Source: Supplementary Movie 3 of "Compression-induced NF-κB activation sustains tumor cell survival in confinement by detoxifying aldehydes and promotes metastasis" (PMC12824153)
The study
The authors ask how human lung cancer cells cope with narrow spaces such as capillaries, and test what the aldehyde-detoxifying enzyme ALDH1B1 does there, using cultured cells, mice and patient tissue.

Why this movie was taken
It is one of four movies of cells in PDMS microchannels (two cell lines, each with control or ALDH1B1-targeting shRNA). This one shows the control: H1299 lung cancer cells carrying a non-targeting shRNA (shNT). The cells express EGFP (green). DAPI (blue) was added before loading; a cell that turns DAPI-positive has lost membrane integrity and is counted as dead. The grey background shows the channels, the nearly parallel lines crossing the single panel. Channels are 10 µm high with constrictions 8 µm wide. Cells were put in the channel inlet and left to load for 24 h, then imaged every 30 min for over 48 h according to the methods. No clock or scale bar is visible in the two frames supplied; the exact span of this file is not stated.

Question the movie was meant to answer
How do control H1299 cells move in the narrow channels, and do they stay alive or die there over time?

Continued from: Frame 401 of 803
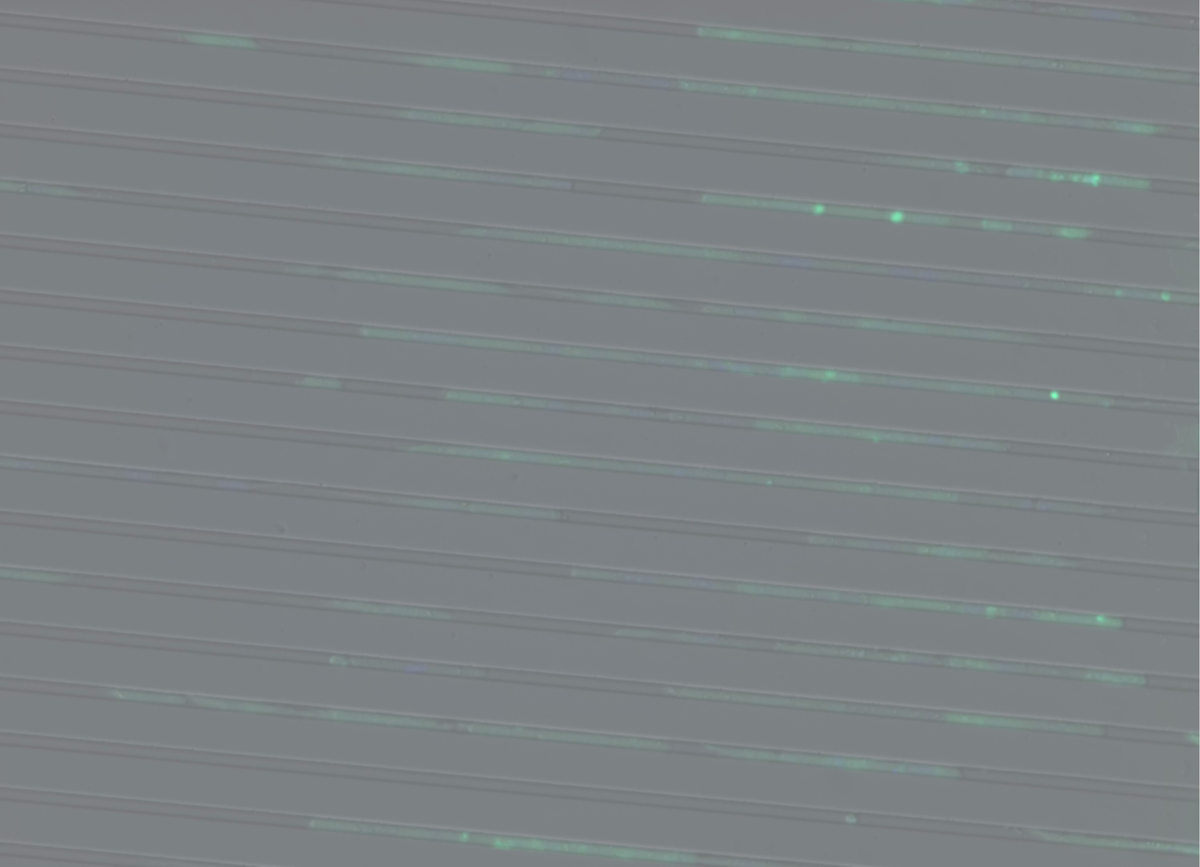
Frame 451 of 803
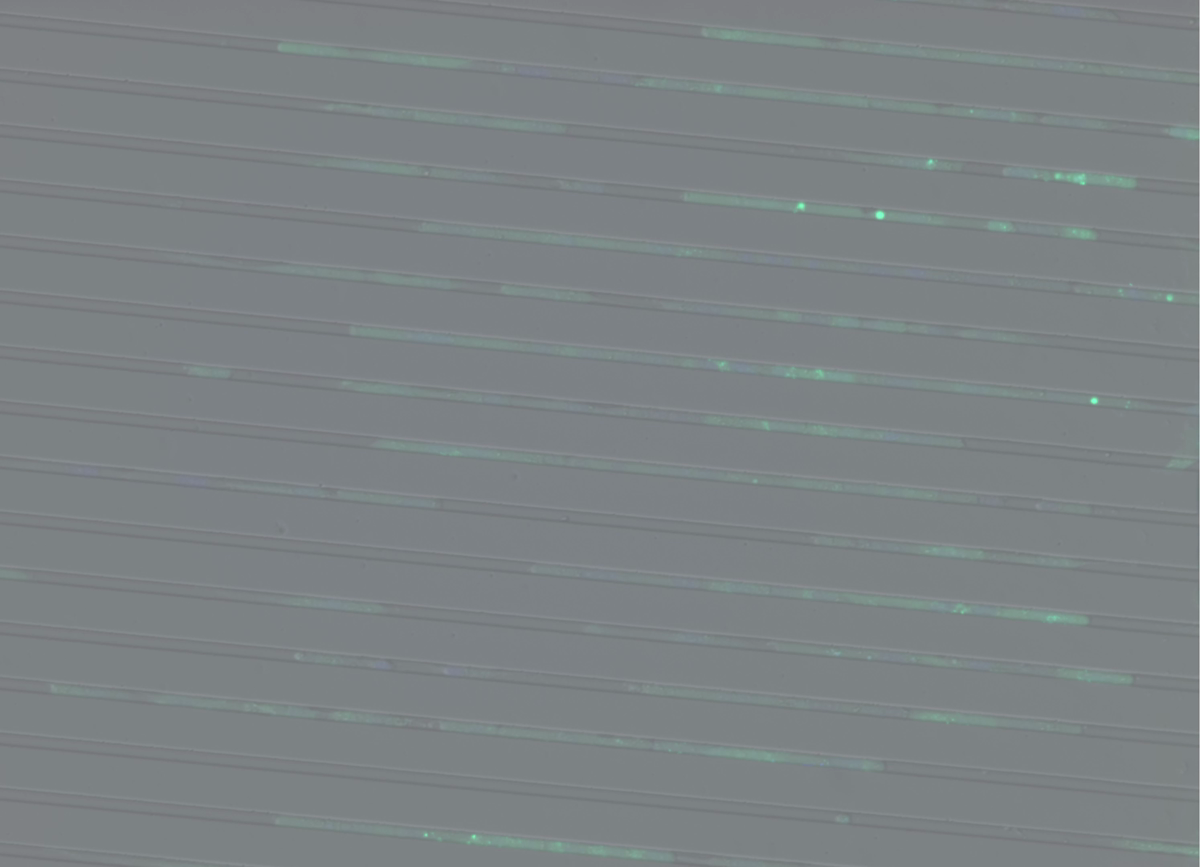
The living H1299 cells keep dividing and crawling outward. In one EGFP-poor stretch of a train, two neighbouring nuclei condense together and each then splits into two small daughters, four in all. In another channel, a dim cell's nucleus condenses into a dense band and separates into two that drift apart along the channel. These are divisions of cells with little EGFP but evidently intact, so a faint DAPI nucleus is no sign of death here.

One cell shows again that polarity can flip without any visible trigger. A short leader holds its place for the first part of the interval, then turns back toward the inlet and meets the cell behind, which is still advancing. The two end as one continuous EGFP-positive body, most likely by contact, though fusion cannot be excluded. Elsewhere a compact leader runs several of its own lengths, with its follower covering nearly the same distance.

Stress near the inlet persists without becoming clear death. EGFP condenses into new clumps in the train that passed the corpse, while the two round bodies in the granular train still move with its front and stay DAPI-negative. The isolated bright body moves back and forth, ending nearer the inlet, which fits passive displacement.

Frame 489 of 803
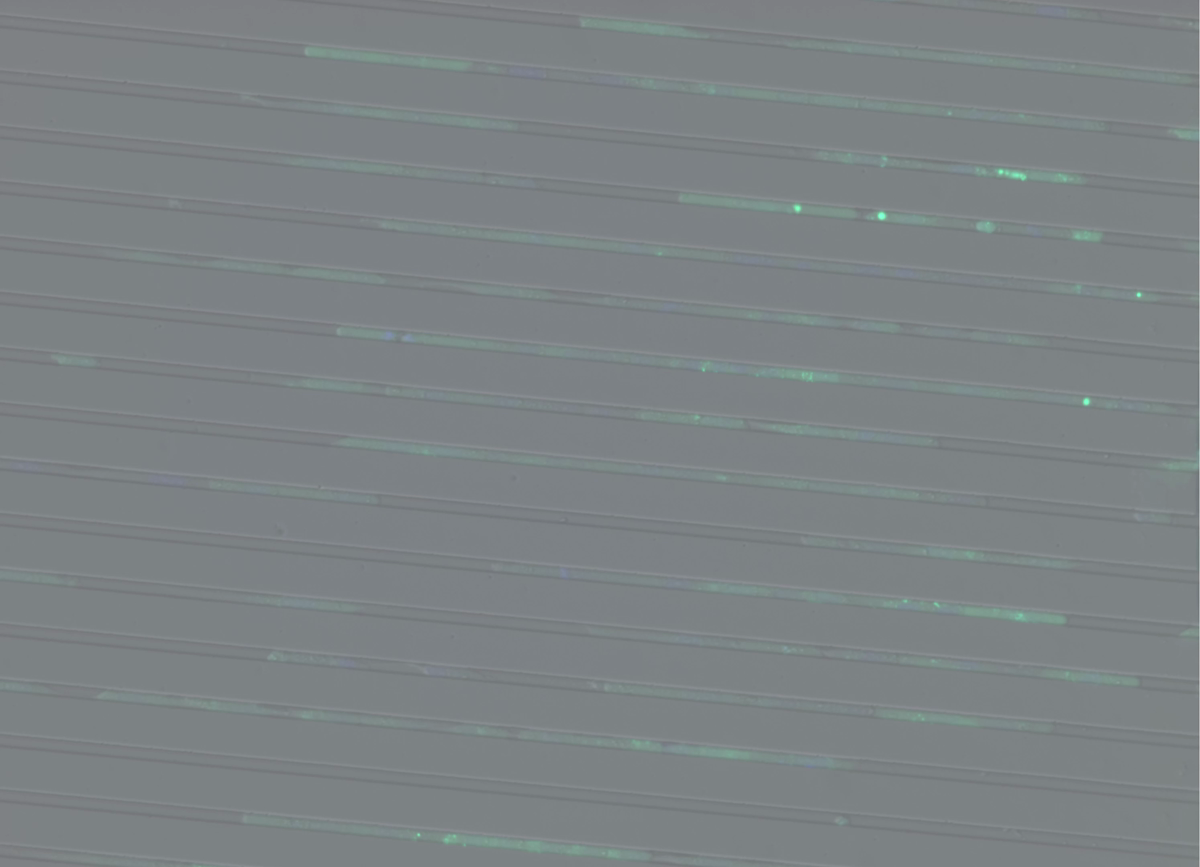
The H1299 cells keep migrating outward as individuals. The compact leader that had pulled ahead covers about three more of its own lengths at a fairly steady pace, and a long train loses its leader to open channel. One front cell pulls back slightly and then holds, so protrusion can stall even with free space ahead.

Proliferation continues. At the tip of one stalled train, a cell's nucleus sharpens into a band across the channel, and two daughter nuclei then flank a new gap in the EGFP, as expected of chromosome segregation followed by cleavage. A narrow DAPI band also appears near another train's front, probably chromatin condensing for mitosis.

In the granular train, the front and the two round bodies have nearly stopped, as expected if living cells had been carrying those bodies. Behind them, a dim cell lying between two compact EGFP-bright masses condenses its faint nucleus into a narrow band. That resembles entry into mitosis in the other trains better than worsening stress. The bright masses themselves stay DAPI-negative, so there is no second death.

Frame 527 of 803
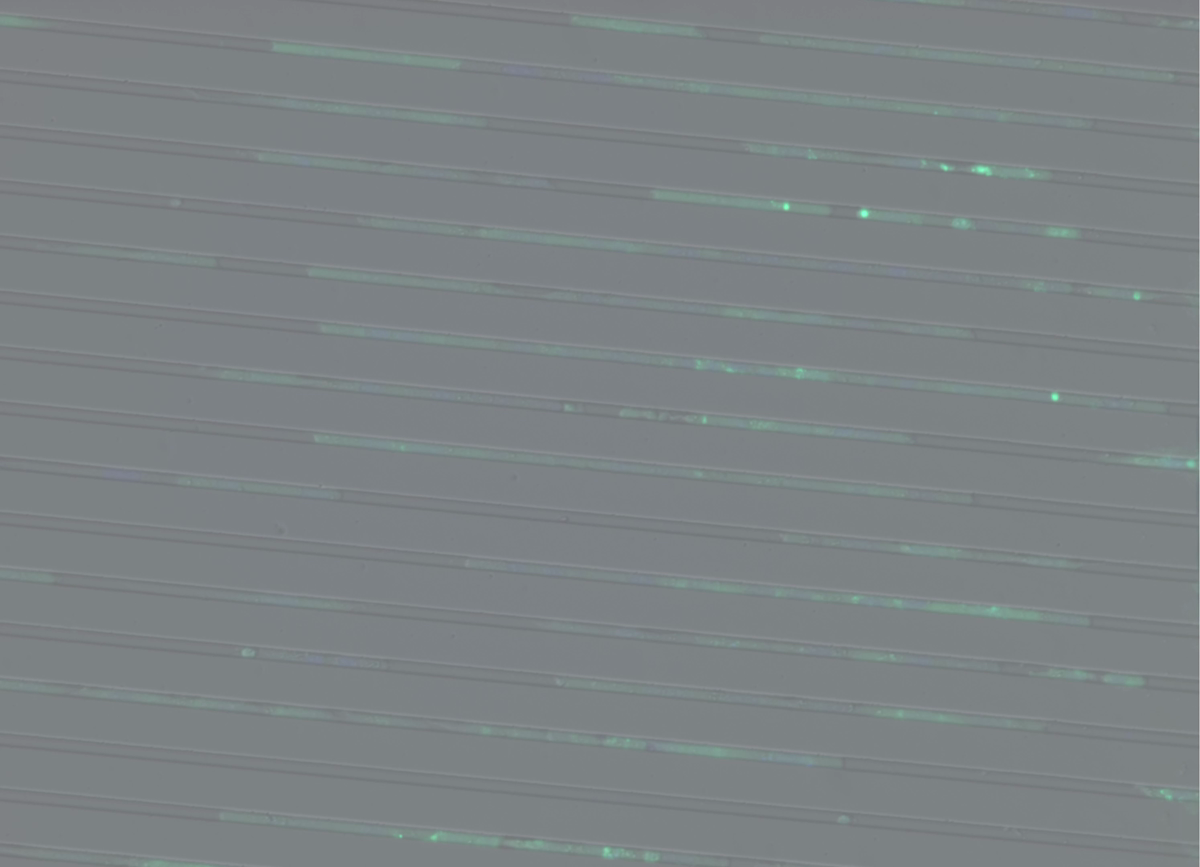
Dividing H1299 cells account for much of what changes now. The narrow DAPI band near one train's front separates into two nuclei that move apart inside an EGFP-positive stretch, so it was a mitosis and not a failing membrane. The condensed nucleus between the two EGFP-bright masses in the granular train also becomes two, with a gap opening between the daughters. Near the inlet, an EGFP-bright cell splits late into two of about half its length, probably another division. The pair of nuclei at the stalled train tip soften and draw together, as daughters decondense their chromatin and spread.

Migration and reshuffling go on. The compact leader leaves the field and its follower advances behind it. In another channel a leader pulls further ahead, and the train behind surges late in the interval. Meanwhile an EGFP-positive cell enters from the outer edge and moves toward the inlet, probably after reversing beyond view, so polarity can also flip far from the crowd.

Stress-like changes reach two train tips. One is left with a small round body in front; the other becomes patchy behind a small detached body, suggesting blebbing, rounding or fragmentation. The two round bodies in the granular train creep outward again with its front. None turns strongly DAPI-positive, so there is no second death.

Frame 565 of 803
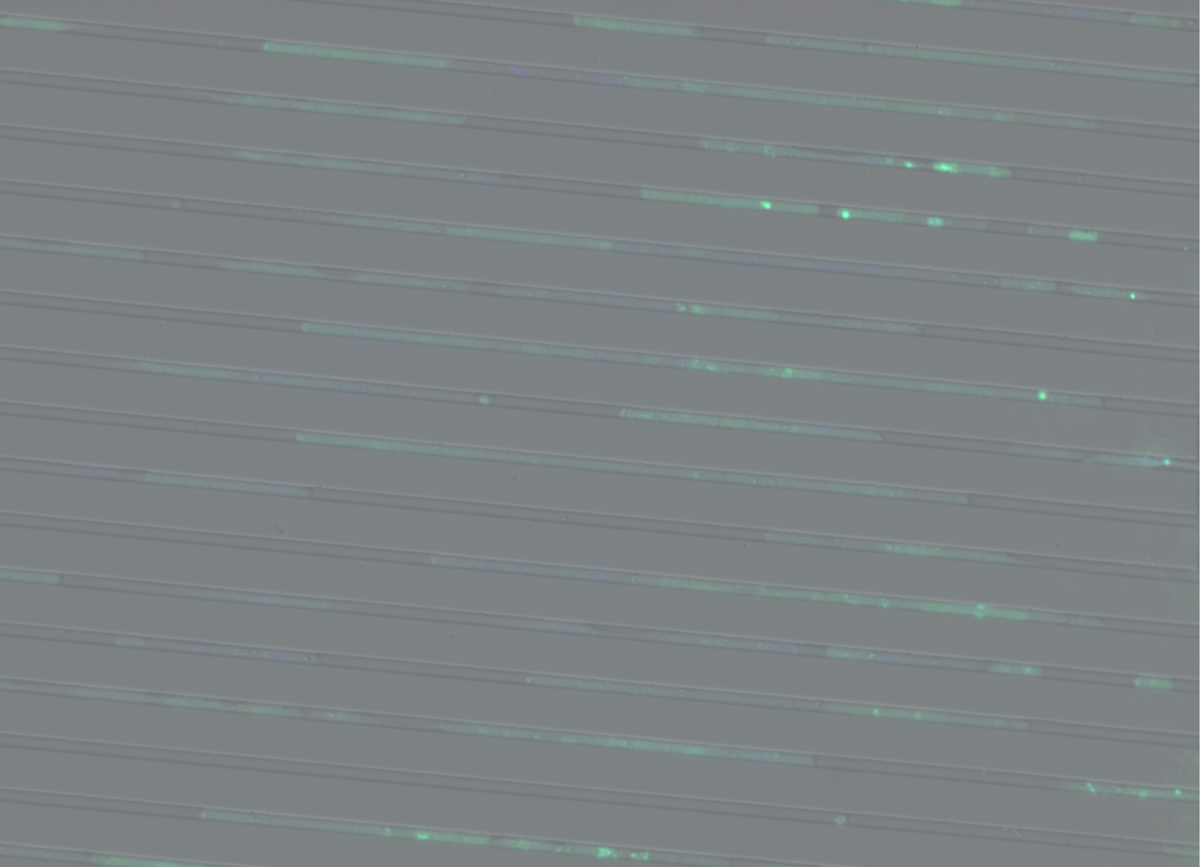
Sister H1299 cells from recent divisions move apart in opposite directions. Near the inlet, the two halves of the split EGFP-bright cell separate steadily, one outward and one back toward the inlet. In the granular train, the gap between the two dim daughters also widens as one moves outward and the other starts toward the inlet, pushing or following the bright mass on that side. Each daughter apparently sets its own polarity along the channel. Further out, a leader is replaced by two shorter EGFP-positive cells, either another division or a detachment.

Most cells keep crawling outward, and fresh ones enter from the inlet. At one affected train tip, a dim cell with a faint nucleus advances behind its small body, so it is probably alive. At the other, the body runs ahead while smooth EGFP replaces the patchy stretch, through recovery or a healthy follower's arrival.

Between a slow leader and its train, the nucleus of an EGFP-poor cell sharpens midway into a compact oblique band spanning the channel, and stays so. Its shape and modest DAPI brightness, like those of the nuclei already seen to split, make mitosis more likely than death. In the granular train, the round bodies still drift with their living neighbours.

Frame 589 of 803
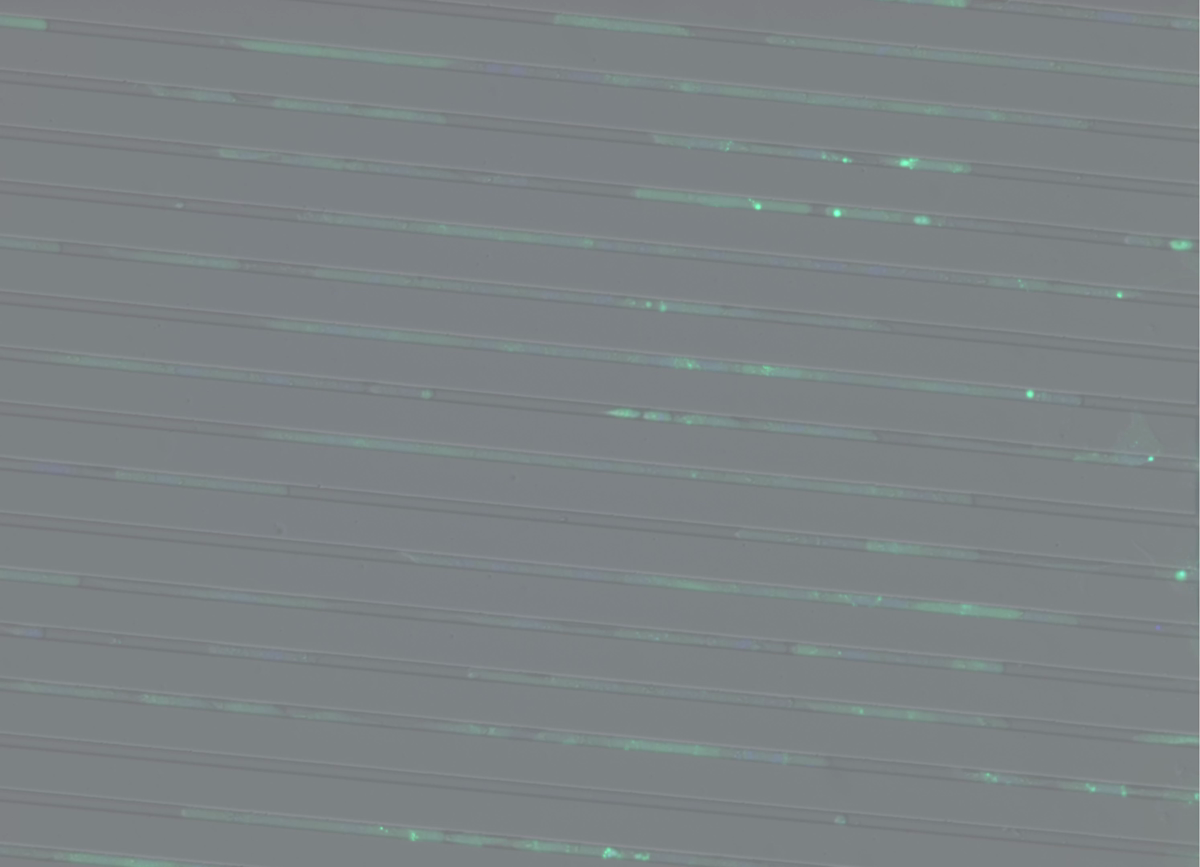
The EGFP-poor H1299 cell with the compact nucleus divides: its DAPI band separates late in the interval into two equal nuclei lying side by side. So confinement has not stopped even this dimly expressing cell, and no second death occurred there. The leader ahead extends its front while its rear hardly moves, so it elongates, with protrusion outpacing rear retraction.

A small, strongly DAPI-positive speck without EGFP enters one channel from the inlet midway and drifts outward with no cell touching it. It is probably condensed DNA from a cell that died upstream, and its motion shows that some slow fluid drift can move debris there.

Outward migration continues, and two more leaders open gaps ahead of their followers, by detachment or division. Of the daughters near the inlet, the outward one advances while its sister is gone from view, probably out through the inlet. In another channel a dim daughter also travels back to the inlet edge, with the compact EGFP-bright mass just ahead of it, still DAPI-negative.

At one train's tip, the leading EGFP quickly condenses into short bright bodies with gaps between, then holds; one contains a faint nucleus, so at least that one is a cell. The round bodies in the granular train keep drifting outward with it. Near the inlet, a thin EGFP-positive sheet extends beyond a channel wall, probably a cell flattening under the PDMS.

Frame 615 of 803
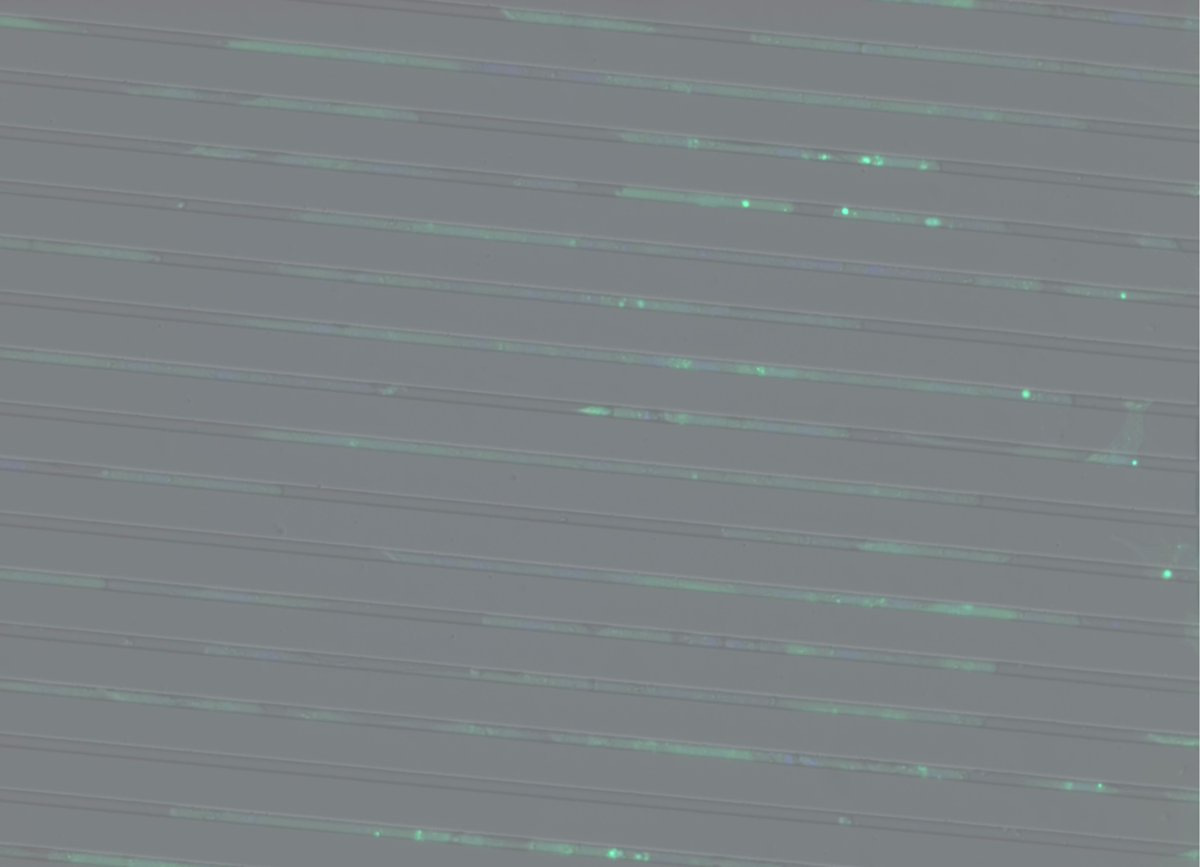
A living H1299 cell shows what it does where the side walls stop constraining it: the thin sheet near the inlet stretches until it bridges two neighbouring channels by the end of the interval. This is active spreading, probably driven by actin protrusion through a gap under the PDMS, and a second faint EGFP-positive sheet spreads beside another bright body. The cells' compact plug shape is thus imposed by the channel.

Outward migration continues. One cell advances by about half its length, while the elongated leader barely moves. Another inlet train splits further, its two parts and their round bodies drifting apart.

Two more cells divide. At one train's rear, and in the middle of another train, a nucleus sharpens into a compact band and then becomes two with a gap between them.

At the train tip of short bright bodies, the front cell moves ahead, tapered and still EGFP-bright. The one behind loses part of its EGFP late while its nucleus becomes compact and clearer, without splitting, which may be early membrane leakage. The DAPI-positive remnant from the inlet drifts on more slowly through its empty stretch and dims, as loose debris would. There is no clear second death within the channels yet.

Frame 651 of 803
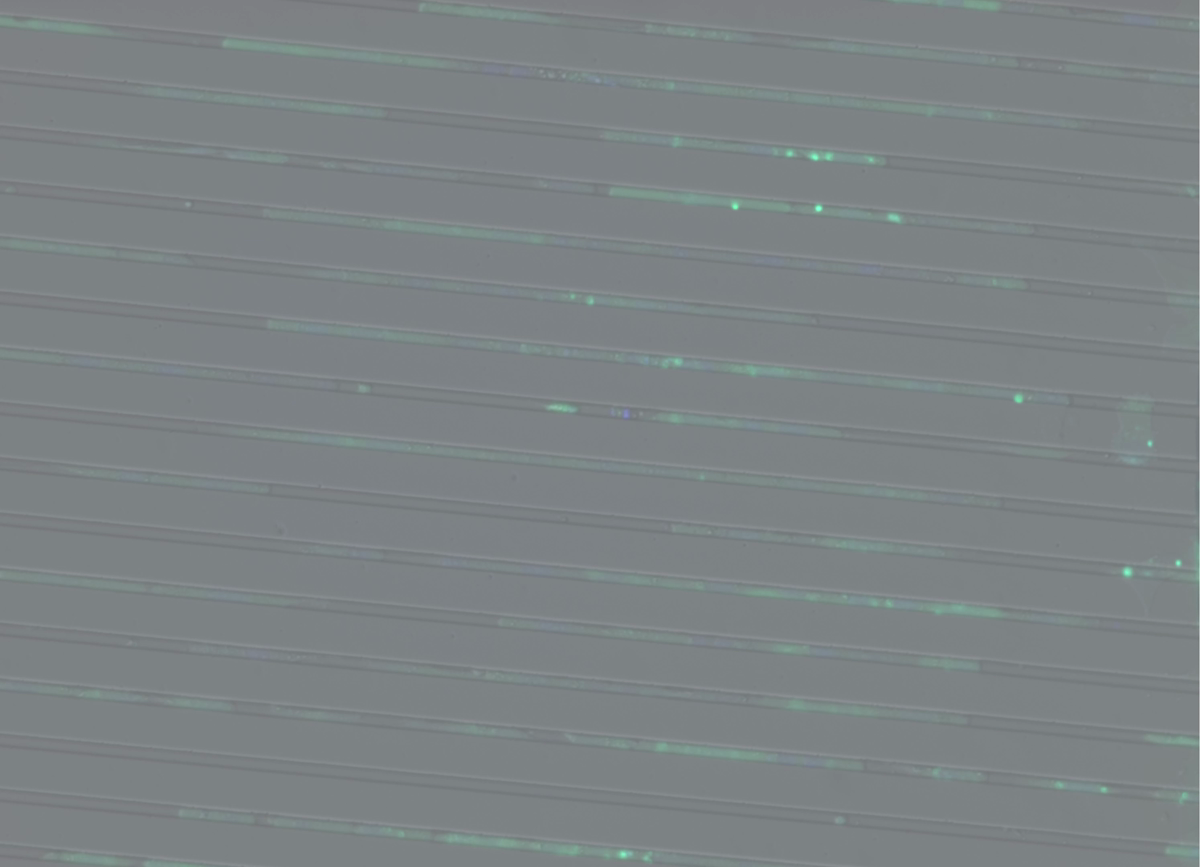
A second H1299 cell dies inside the channels, at the train tip where EGFP dimmed last time. Its EGFP fades to about a tenth of its former level by the end, while its nucleus brightens about threefold with DAPI, close to the first corpse. The loss is spread over several images, slower than the first death, as if the cytosol leaked out gradually. The remnant nearly stops while the EGFP-bright leader stays ahead. In another train, a dim cell breaks late into EGFP granules and its faint nucleus splits into uneven specks, unlike a mitotic pair; it is perhaps a third dying cell. By contrast, the two newly divided pairs elsewhere become diffuse, as expected in living cells after mitosis. The loose remnant from the inlet stops and fades.

Several cells still migrate outward, while some fronts stall or retract slightly. The trailing part of the split inlet train catches up its slow front, nearly closing their gap. Another inlet cell retreats with its bright body. The spread cell keeps bridging the channels but withdraws its lower foot, making a compact sheet; a bright body moves with it, probably attached or engulfed.

